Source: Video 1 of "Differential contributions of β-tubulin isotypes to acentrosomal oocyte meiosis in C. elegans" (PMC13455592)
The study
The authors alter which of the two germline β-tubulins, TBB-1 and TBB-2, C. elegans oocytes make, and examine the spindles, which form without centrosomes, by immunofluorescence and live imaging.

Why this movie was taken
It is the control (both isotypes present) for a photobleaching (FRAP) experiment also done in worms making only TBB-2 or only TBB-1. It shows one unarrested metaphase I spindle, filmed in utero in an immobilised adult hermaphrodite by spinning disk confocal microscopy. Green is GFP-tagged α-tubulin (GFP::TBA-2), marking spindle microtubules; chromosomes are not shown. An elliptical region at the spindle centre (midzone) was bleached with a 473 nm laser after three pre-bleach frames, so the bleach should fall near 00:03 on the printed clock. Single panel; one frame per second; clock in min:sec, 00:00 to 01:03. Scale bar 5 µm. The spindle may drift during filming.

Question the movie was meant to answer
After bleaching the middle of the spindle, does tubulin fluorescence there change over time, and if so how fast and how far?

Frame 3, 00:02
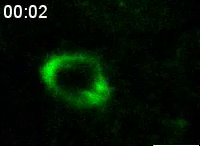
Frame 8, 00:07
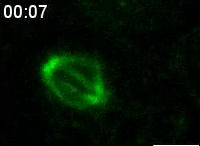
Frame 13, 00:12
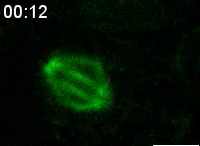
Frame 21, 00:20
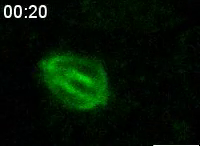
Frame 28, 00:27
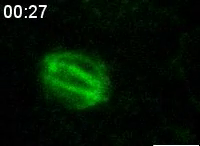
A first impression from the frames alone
Bleached central bundle refills as a short, isolated, mid-spindle segment that outshines the poles. Before the bleach the bundles were brightest toward the poles. From about 00:09 GFP::TBA-2 returns to the central bundle as a segment roughly 2 µm long (my reading from the sheets), centred at mid-spindle, with a dimmer stretch before the compact pole. By 00:18-00:23 it is brighter than either pole, so the axial profile has inverted. Entry by sliding from unbleached poles would fill the edges first. The segment is close to the length of a bivalent, so new polymer may form preferentially beside chromosomes, or severed microtubules may seed growth inside the bundle. The background does not say where within the midzone new tubulin should enter. A focus shift could exaggerate the segment, but it stays visible for more than ten seconds.

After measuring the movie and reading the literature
Bleached spindles refill from the middle outward
After the middle of a worm egg's spindle is bleached, glowing tubulin returns first to the very centre, in all three spindles filmed, probably because new tubulin is added there while the bleached material is carried toward the poles.

What remains untested comes first: these films carry no chromosome or plus-end marker and only one focal plane, and a static alternative to polymer movement is not excluded.

The observation holds. In the control spindle the bleached upper bundle refills as a segment 1.6-2.2 µm long. At frame 17 its middle stands at 150 grey levels between flanks of 95 and poles of 141 and 98; before the bleach it was 160 between 169 and 201. Averaged across the spindle, the middle-to-flank ratio climbs to 1.19 and settles at 0.84. The middle-first refill appears in three of three FRAP spindles. The stronger statement, middle brighter than both poles, holds in two of three and fails in TBB-2-only. It is not confined to one bundle, and a milder version returns late in the film, so viewing angle adds to it.

Part of the inversion is the poles going dark. Three of six pole caps clearly dip and refill while the centre rises; the other three barely dip or do not refill. The dark zone splits into two minima that drift outward in six of six half-spindles.

I read this as tubulin added mainly around mid-spindle while bleached polymer is carried poleward. A model with both beat uniform exchange, movement without a central source, and simple centre-weighted exchange in three of three spindles with either reference profile. A static centre-weighted model with a temporarily dark tubulin pool does better: it wins two of six fits and also makes the dark minima drift. So the drift does not prove transport, and I give the combined reading 65%. Every model that fits well needs incorporation concentrated in the middle. To that extent the first reader was right, and entry by sliding from the poles is not supported. Placement beside bivalents, or seeds made by severing, is a guess.

The source paper plots only region-averaged recovery, with stills at -3, 0 and 27 s that skip this stage. Poleward movement of bleach marks in these spindles is already published at 8.5 ± 2.2 µm/min (PMC8225387), and it is the main outside reason to favour transport. What is left as new is modest: the middle-first pattern with partial pole dimming, in three spindles, and the warning that a mid-spindle recovery curve may mix assembly with transport. Registered axial profiles from all 33 plotted spindles, with a chromosome marker, would decide it.

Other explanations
1. Static centre-weighted exchange with a temporarily dark local tubulin pool. Fits best in 2 of 6 fits and produces drifting minima. Against: loses 4 of 6 despite two more parameters, and in the control and TBB-1-only fits it needs very fast central exchange (0.9-1.0 per s, at or near the allowed limit in the control). About 20%. It shares centre-concentrated incorporation with the favoured reading.
2. Static centre-weighted exchange, constant pool: loses 6 of 6 to movement with source. My earlier statement that this rival gives no moving minima was wrong. About 3%.
3. Focus change or tilt. The spindle rotates and drifts and the upper bundle is mildly mid-peaked late. But mid/flank exceeds its late range during recovery in 3 of 3 independently drifting spindles. No z-stack exists to exclude it. As sole cause about 8%.
4. Uniform exchange and uneven bleach: worst fit in 6 of 6, still poor with a time-varying pool (0.083-0.156). About 3%.
5. Inward sliding from the poles: fits allowed inward speeds and returned outward ones in every case. About 1%.
6. Display scaling or splice: nothing found. Under 1%.

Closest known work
Nearest: PMC8225387, Lantzsch et al. 2021 (opened, passages only). Same: C. elegans metaphase I, GFP-tubulin, FRAP at 1 frame per s; recovery half-time about 5 s at centre and 4 s at poles; stripes bleached near poles move poleward at 8.5 ± 2.2 µm/min (n=6). Differs: thin stripes; movement reported for near-pole marks; the passages read do not describe middle-first refilling of a wide central bleach, a dark zone splitting in two, or pole dimming. Left as new: only that spatial pattern, in three spindles.
PMC11398696 (opened, passages): same type of FRAP; centre t1/2 12.4 s, poles 11.3 s; region curves.
PMC9757581 (opened, passages): pole FRAP of tubulin, ZYG-9 and ASPM-1, 5-10 s intervals.
PMC10005782 (opened): no FRAP experiment matched.
PMC6168254 (search opening only): Drosophila oocytes, Subito recruits gamma-tubulin to the spindle equator to nucleate microtubules.
PMC10284841 (search opening only): Xenopus extract, branching nucleation near chromosomes.

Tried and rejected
Unregistered pixel-by-pixel recovery: bundle displacement gives false values above 1. Ridge fractional recovery at the flanks: denominators near zero in places. First transport model lacked a central source; replaced by checks (a check returned nothing). Sharpness as a focus test followed bleach contrast. Drift of the dark minima as proof of transport: rejected, because static models drift too. 'Worse fit in all three' for every static model: withdrawn, because the dark-pool version wins 2 of 6. Extra centre-weighted exchange on top of movement helped only TBB-2-only. Flux differences between genotypes: not claimed.

